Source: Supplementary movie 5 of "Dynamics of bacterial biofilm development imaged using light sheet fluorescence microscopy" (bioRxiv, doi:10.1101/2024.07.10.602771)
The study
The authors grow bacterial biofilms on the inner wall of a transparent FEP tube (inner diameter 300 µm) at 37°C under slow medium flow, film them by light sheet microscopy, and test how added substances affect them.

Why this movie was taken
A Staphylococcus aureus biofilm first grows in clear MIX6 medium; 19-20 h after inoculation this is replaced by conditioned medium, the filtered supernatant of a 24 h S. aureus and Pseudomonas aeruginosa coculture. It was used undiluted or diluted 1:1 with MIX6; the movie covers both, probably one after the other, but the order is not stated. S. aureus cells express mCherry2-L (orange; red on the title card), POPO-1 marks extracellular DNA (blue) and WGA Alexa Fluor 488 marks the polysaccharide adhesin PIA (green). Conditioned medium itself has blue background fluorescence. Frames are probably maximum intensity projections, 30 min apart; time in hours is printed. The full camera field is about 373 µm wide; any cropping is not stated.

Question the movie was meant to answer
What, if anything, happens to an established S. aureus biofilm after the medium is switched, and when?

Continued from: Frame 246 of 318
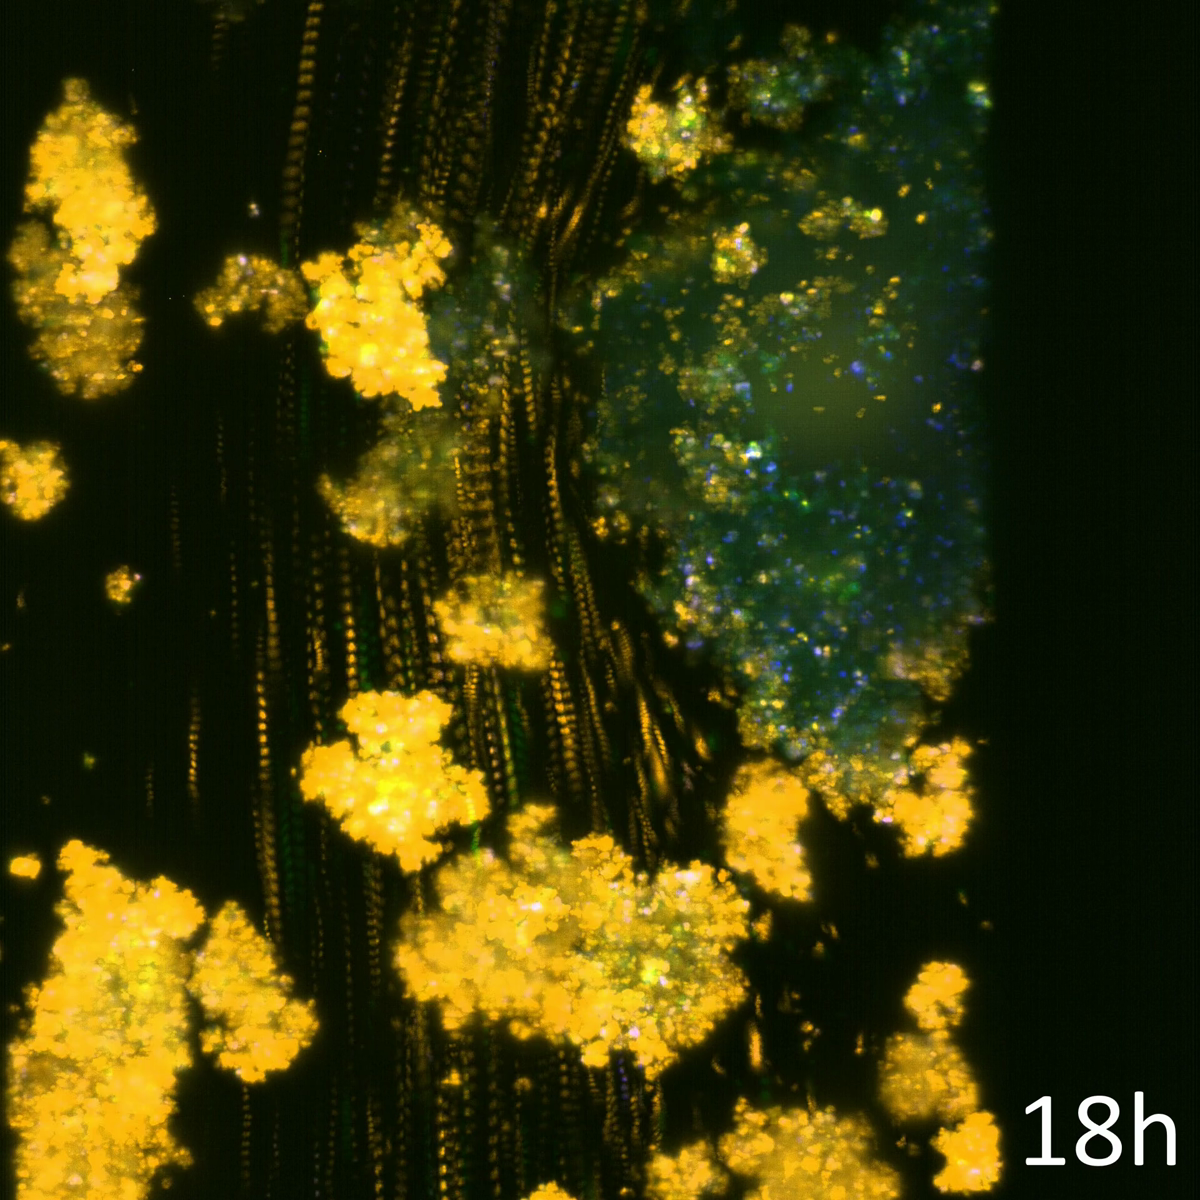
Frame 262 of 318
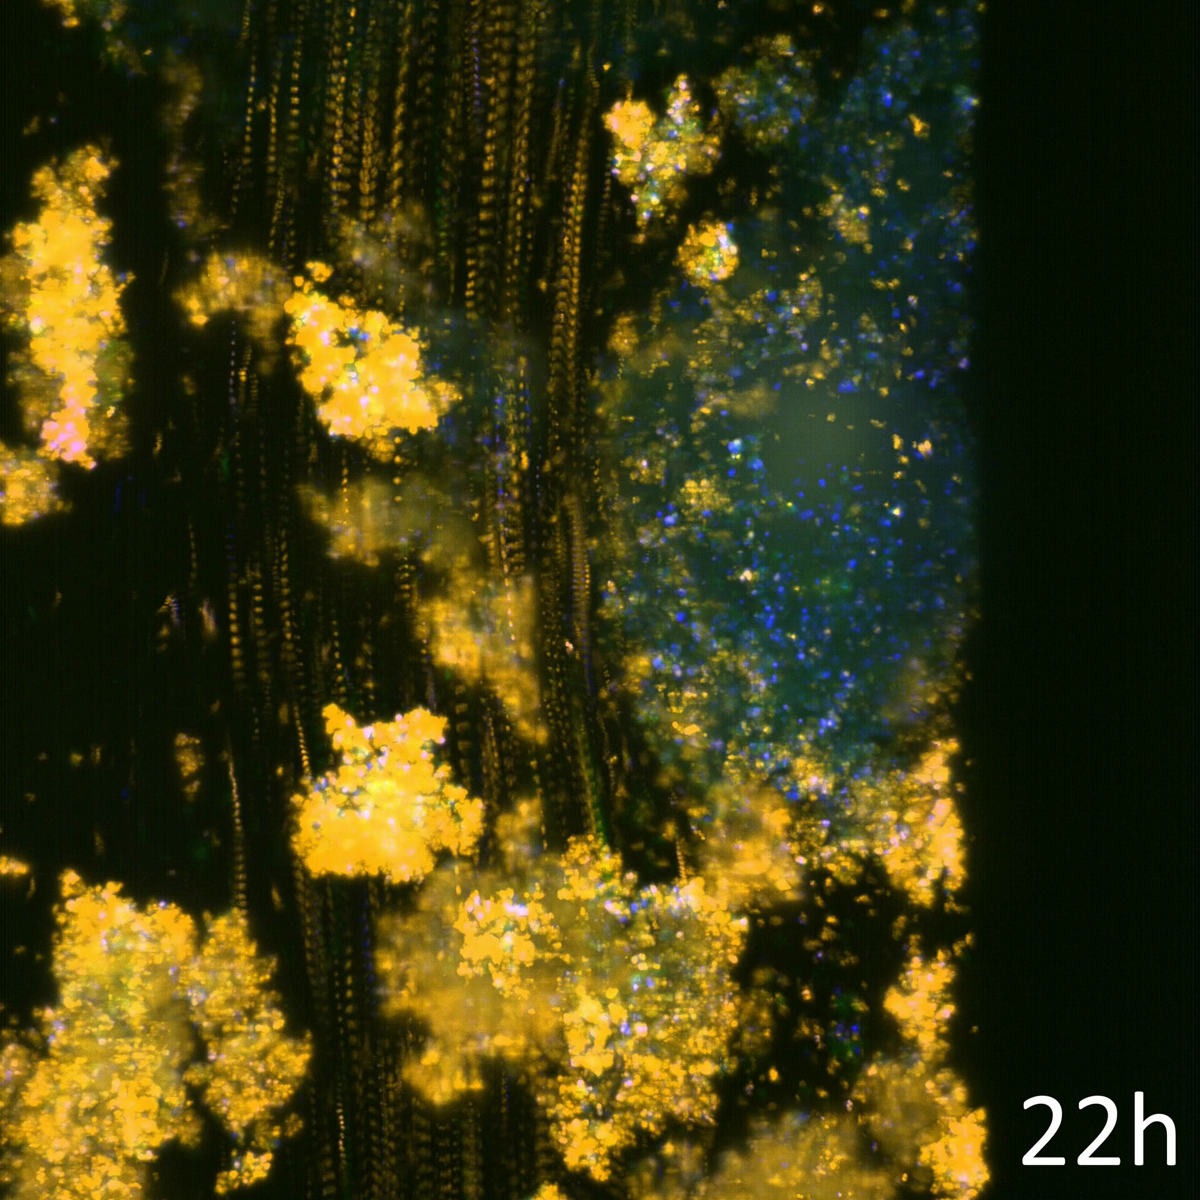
The second Staphylococcus aureus biofilm keeps its hold through 22 h while more of its DNA becomes accessible and some colonies lose their uniform mCherry. POPO-1 dots increase in the huge right-wall colony, mainly from 20 h, then appear among the grains of the lower central colony and at the tip of the upper-left one. Since the lumen stays dark, filtrate background alone cannot explain this rise; more cells are probably becoming permeable or lysing, though continued dye uptake could contribute.

The lower central and lower-left colonies change from near-confluent mCherry to bright grains over a dimmer interior, much as the huge colony did earlier. Starved or oxygen-poor interiors are plausible, but scattering through thicker biofilm would also blur and dim them.

Colonies now creep steadily along the axis, opposite to the 17 h jerk and so probably downstream: most by about 0.5 µm per 30 min, the loosest by 2-3 µm. The upper central one tilts by 20 h, while the lower central one extends along the axis. Attachments under sustained shear seem to yield slowly. Without a visible filtrate signal, which dilution would weaken, exposure cannot be timed, so none of these changes can yet be assigned to conditioned medium.

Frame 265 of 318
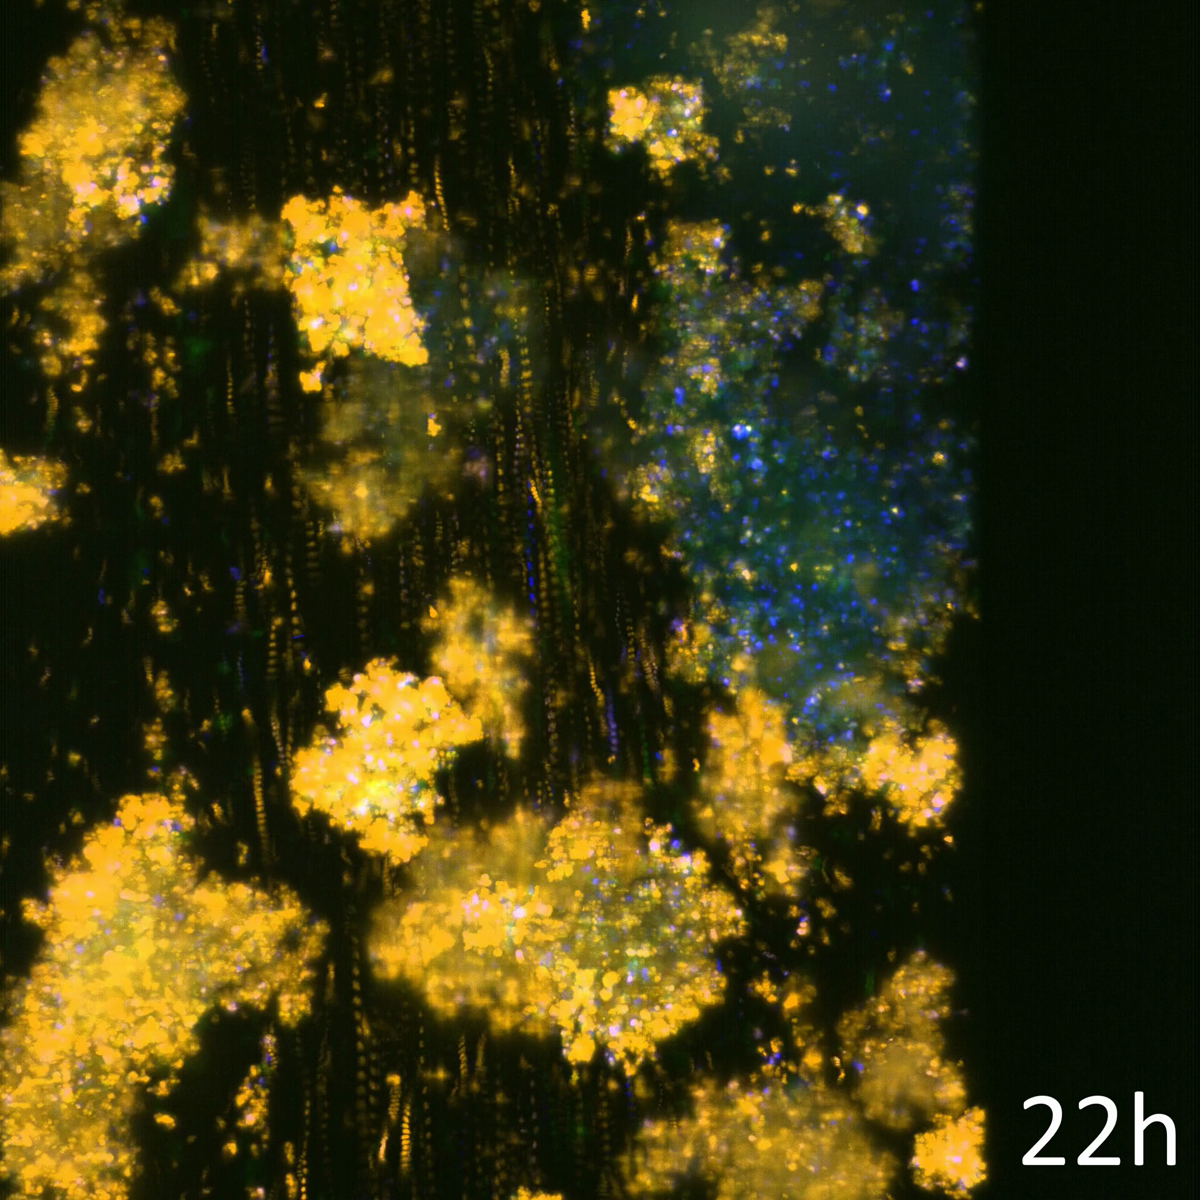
The second Staphylococcus aureus biofilm springs back without letting go. Within one 30 min step, most colonies reverse the slow creep of the past hours: half move at least 10 µm, and the loosest about 27 µm, all in the same direction along the axis. The lower-left mass and right-wall clump shift this way, the central column pivots, and the lower central colony shortens, drawing in the extension I noted earlier. A small colony beside the huge one and many of that colony's POPO-1 dots stay nearly fixed, so this is not a field shift. The lobes behave as a viscoelastic gel, stretched by shear and recoiling around surviving anchors when the shear drops.

Shed mCherry-bearing cells and clumps change from long trails to shorter ones and scattered specks, as near 10 h in the first run, which fits slowed or interrupted flow. The huge colony also loses grains along its lumen edge and upper part, so some weakly held material leaves.

The first biofilm was rearranged at 11, 17 and 22 h and this one at 17 and 22 h, at the same clock times although only the first had filtrate by 22 h. A scheduled flow disturbance is therefore the best explanation for both, and the first biofilm's 22 h upheaval need not be a filtrate effect. mCherry stays strong and the lumen stays dark, so neither wholesale lysis nor filtrate exposure is shown.

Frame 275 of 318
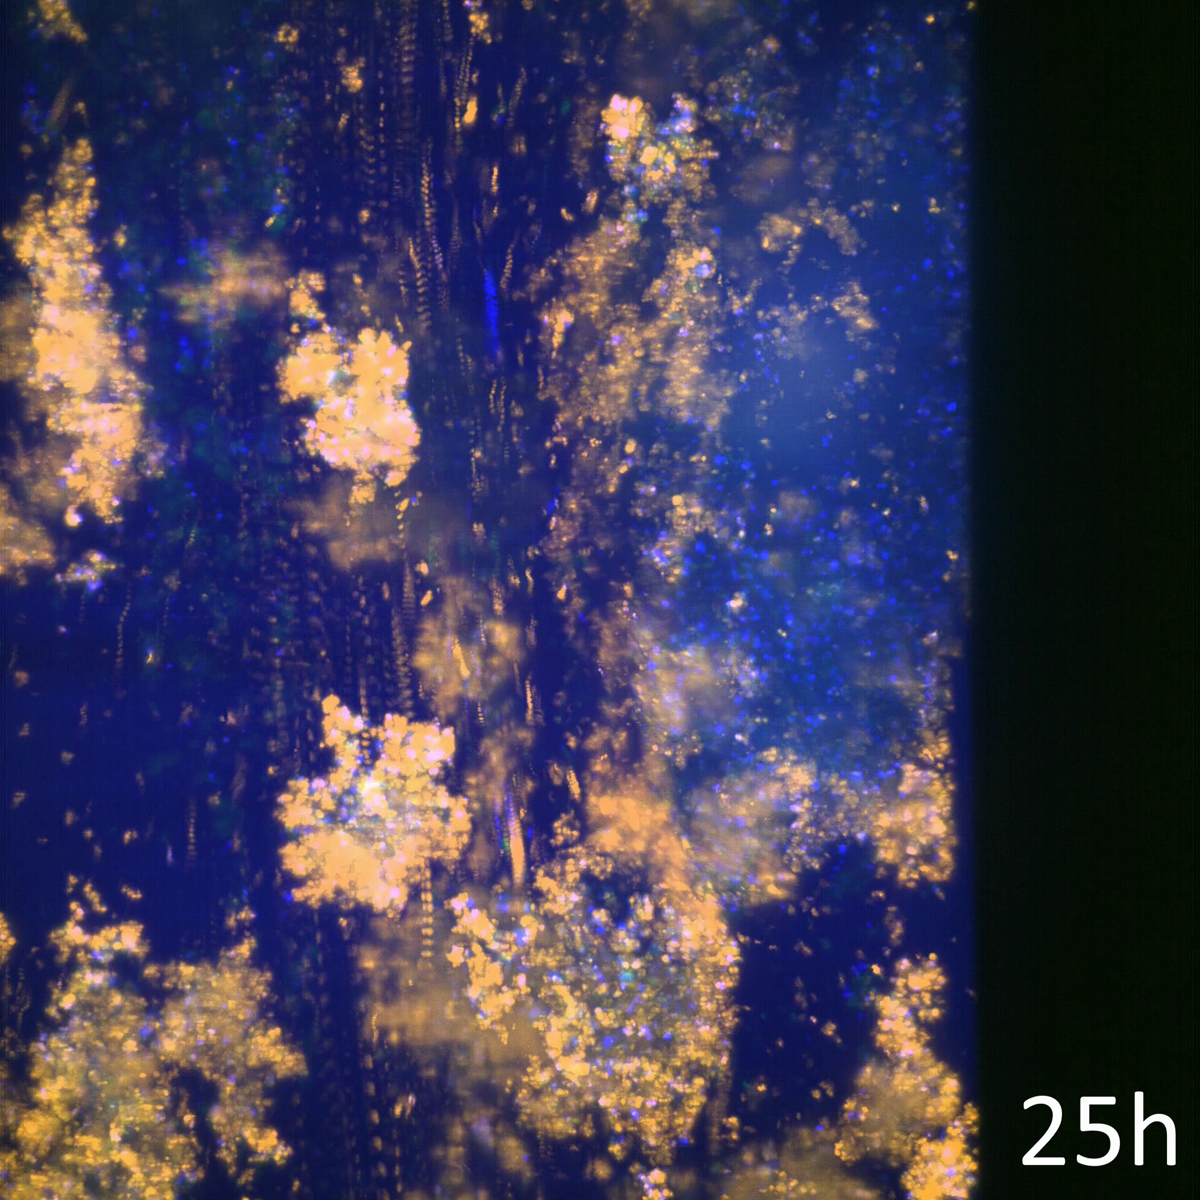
The diluted filtrate reaches the second Staphylococcus aureus biofilm only now: background in the POPO-1 channel begins to rise at about 23 h, is clear at 24 h and stronger at 25 h. The 22 h recoil therefore preceded visible exposure, which supports a flow disturbance as its cause.

Colonies first swing back part of the way over the next 30 min, most by a few micrometres, as a stretched gel does when shear returns. They then go on creeping the same way at roughly 1-2 µm per 30 min, the loosest at 6-11 µm, two to three times or more their pace at 19-22 h. No such speeding followed the smaller 17 h jerk, so filtrate may be softening the matrix, though anchors broken during the recoil would also let colonies creep faster.

The lower-left mass recedes, loses its confluent mCherry and opens into porous lobes. This began before clear exposure, so the filtrate may at most be adding to it. Meanwhile, mCherry-bearing clumps gather along the lumen edge of the huge colony, probably lodged from the stream or shifted from its own margin.

Rising background now makes POPO-1 gains unreliable as evidence of lysis. If this run follows the first delay, detachment would come near 30 h.

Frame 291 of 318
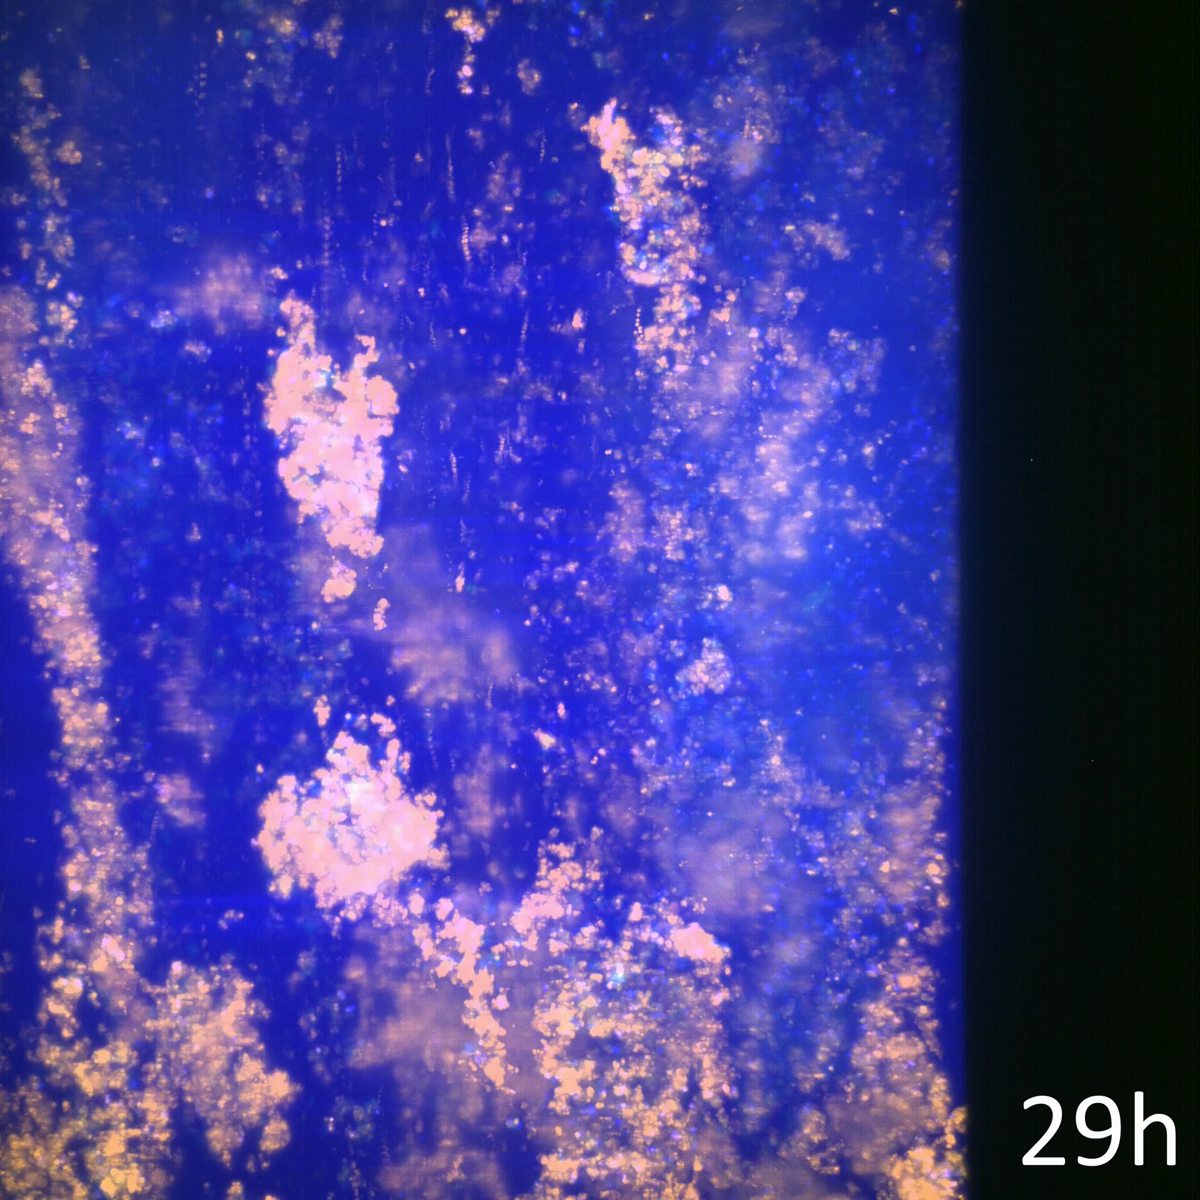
The second Staphylococcus aureus biofilm keeps its hold but stretches and recoils like a soft gel, with no collapse by 29 h, about 6 h after diluted filtrate became visible. From 25 h the upper-left wall colony stretches along the axis into a granular band, and the upper central one grows a ragged tail by 27 h. In the second 27 h view both are disturbed: the band is replaced by a broad smear of mCherry-bearing material sweeping through the same place, and the upper central colony draws its tail in. By 28 h a band again lies along the wall, so the old one probably lifted, flapped and settled while still tethered, though new material may have lodged there. By 29 h the band meets the lower-left mass and the central colony has stretched again.

This jolt comes about 5 h after the 22 h recoil, again suggesting a recurring flow disturbance rather than the filtrate itself. Filtrate factors may be softening the matrix so that the same jolt moves more material, but creep preceded exposure, so they need not be its cause. The lower central colony gathers into a tighter rosette, and grains fill the gap beside the lower right-wall clump, probably spread from neighbours or lodged from the stream.

Drifting trails become sparser by 29 h, so no sustained shedding surge is evident, though bright background may hide faint ones. It already exceeds that of the undiluted run, so its brightness cannot be read as dose, and it tints the colonies, so lysis cannot be judged. The first run's 7 h delay is not yet reached.

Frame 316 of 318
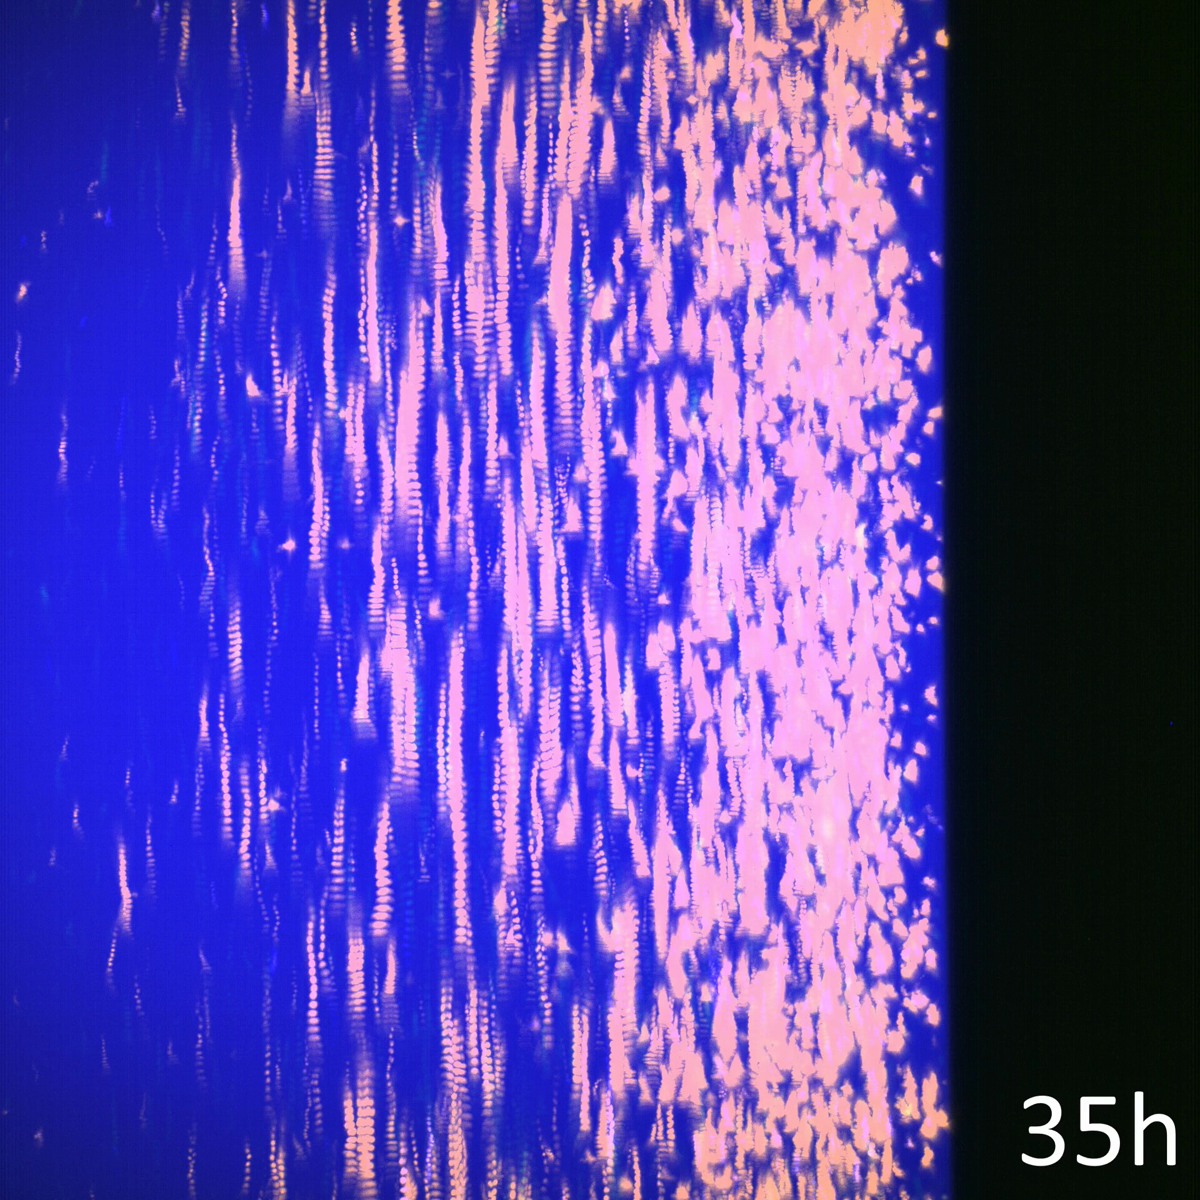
The second Staphylococcus aureus biofilm also detaches, but later: about 11 h after diluted filtrate first became visible, against about 7 h undiluted. Measured from the half-way point of each background rise, the delays are closer, about 9 and 6.5 h. Colonies creep only slightly until 32 h, apart from the upper-left band thinning. In the first 33 h view lobes are displaced by differing amounts and gaps open in the lower biofilm, but half an hour later the central colonies and the lumen edge of the huge one are back within about a micrometre of their earlier places, while more material streams past. The attachments thus still recoil elastically. This jolt again follows the last by about 5 h. Yet by 34 h every colony, including the huge one, has left the wall.

Slow weakening of attachments followed by sudden mechanical failure fits both runs, each within 1-1.5 h of a jolt that earlier attachments had survived. Halved doses of proteases, nuclease or surfactants could explain the longer delay, although the biofilms differed, the background rose more slowly here, and there is one run of each.

Dense mCherry-bearing clusters stream through the lumen and persist at 35 h, favouring continued release upstream and dispersal over wholesale lysis. The bright background still hides any DNA change. Clusters again crowd the right side while the left stays sparse, so settling or lopsided supply is likelier than slow near-wall flow alone.

